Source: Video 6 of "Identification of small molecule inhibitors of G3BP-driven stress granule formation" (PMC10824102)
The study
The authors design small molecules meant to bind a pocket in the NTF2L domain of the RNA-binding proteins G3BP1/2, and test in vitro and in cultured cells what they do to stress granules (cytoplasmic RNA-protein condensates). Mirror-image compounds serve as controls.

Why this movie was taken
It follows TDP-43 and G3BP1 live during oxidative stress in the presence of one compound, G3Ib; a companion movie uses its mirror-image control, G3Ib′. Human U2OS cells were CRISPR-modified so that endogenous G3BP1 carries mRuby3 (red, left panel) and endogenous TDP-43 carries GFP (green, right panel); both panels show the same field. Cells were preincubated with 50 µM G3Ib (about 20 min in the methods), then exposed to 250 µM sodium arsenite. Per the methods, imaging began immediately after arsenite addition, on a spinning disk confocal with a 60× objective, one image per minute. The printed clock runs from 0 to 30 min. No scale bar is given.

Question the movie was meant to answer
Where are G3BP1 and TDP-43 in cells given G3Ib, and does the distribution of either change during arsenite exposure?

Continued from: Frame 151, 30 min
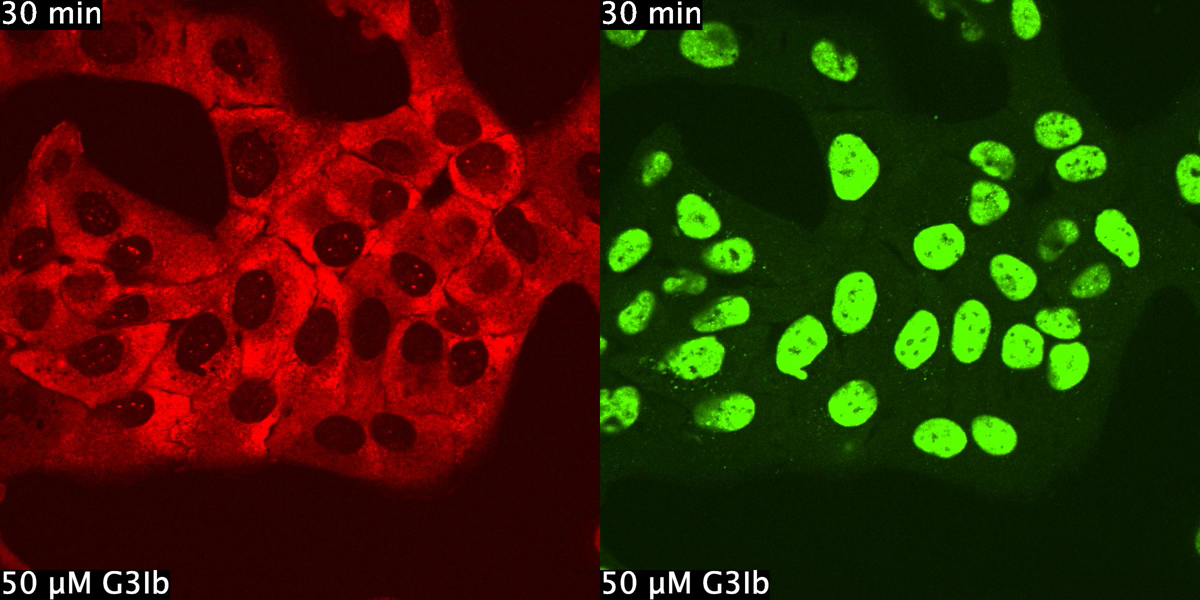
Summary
In other work, arsenite activates HRI, eIF2α is phosphorylated, ribosomes run off, and the exposed mRNA drives G3BP1 to condense into stress granules, which can recruit TDP-43. G3BP1's NTF2L domain links the network, and G3Ib binds its pocket and competes with Caprin-1 (reviewed in PMC13036192). These cells never reach visible cytoplasmic condensation. At 0 min, after preincubation, G3BP1 is dispersed in the cytoplasm and TDP-43 is concentrated in the nucleoplasm around probable nucleoli. Through 11 min, the absence of granules is within the normal lag, because the mirror-image companion at the same arsenite dose first shows granules at about 12–13 min. From 15 min it is informative. At 19, 23 and 30 min, G3BP1 is still dispersed, with the same fine mottling and no bodies that grow or deplete their surroundings. TDP-43 stays nuclear in most cells; in two neighbours, probably sisters just after division, it moves from cytoplasm into nucleus. This fits G3Ib holding the G3BP1 network below its assembly threshold, although neither movie reports the upstream translation arrest.

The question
G3BP1 is cytoplasmic and dispersed, and TDP-43 is predominantly nuclear, in cells given G3Ib. Neither enters stress granules during 30 min of arsenite. The movie answers this clearly at the scale of visible granules: compare 0 min with 15, 23 and 30 min. The G3Ib′ companion shows that the dose works, since G3BP1 granules fill those cells and some cytoplasmic TDP-43 gathers at them; the block therefore depends on the active mirror form. The movie cannot exclude clusters too small to resolve, or a modest nuclear loss of TDP-43, because many nuclei are near display saturation. Blocked condensation by pocket binding is the favoured cause; a readout of eIF2α or translation would exclude an upstream effect. TDP-43 staying nuclear does not show direct protection by G3Ib, because nuclei also stay bright in the companion.

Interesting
1. Small dots in the G3BP1 channel lie inside many nuclei from 0 min. They roughly double in number and grow more than twice as bright, mainly after 11 min. They rise similarly in the G3Ib′ companion, and similar dots appear in GFP-tagged G3BP1 cells, so neither G3Ib nor the mRuby3 tag alone explains them. They could be a nuclear G3BP1 pool responding to arsenite, or an effect of imaging time or focus. Imaging without arsenite, G3BP1 antibody and nuclear-body markers would test this.

2. Two neighbouring cells begin with TDP-43 filling the cytoplasm well above their neighbours' level. Over 30 min this excess drains almost completely while their nuclei brighten and come to exclude G3BP1. Import after a recent division is the likeliest cause, and would mean that import still works under arsenite and G3Ib; focus probably adds to the nuclear brightening. Z-stacks, a DNA marker and imaging before arsenite would settle it.

3. TDP-43-channel specks, clearest beside one nucleus at the lower left, have no G3BP1 partners and become fewer across the sheet. Vesicles are likelier than TDP-43 assemblies. Lysosomal markers, TDP-43 antibody and untagged controls would separate these.

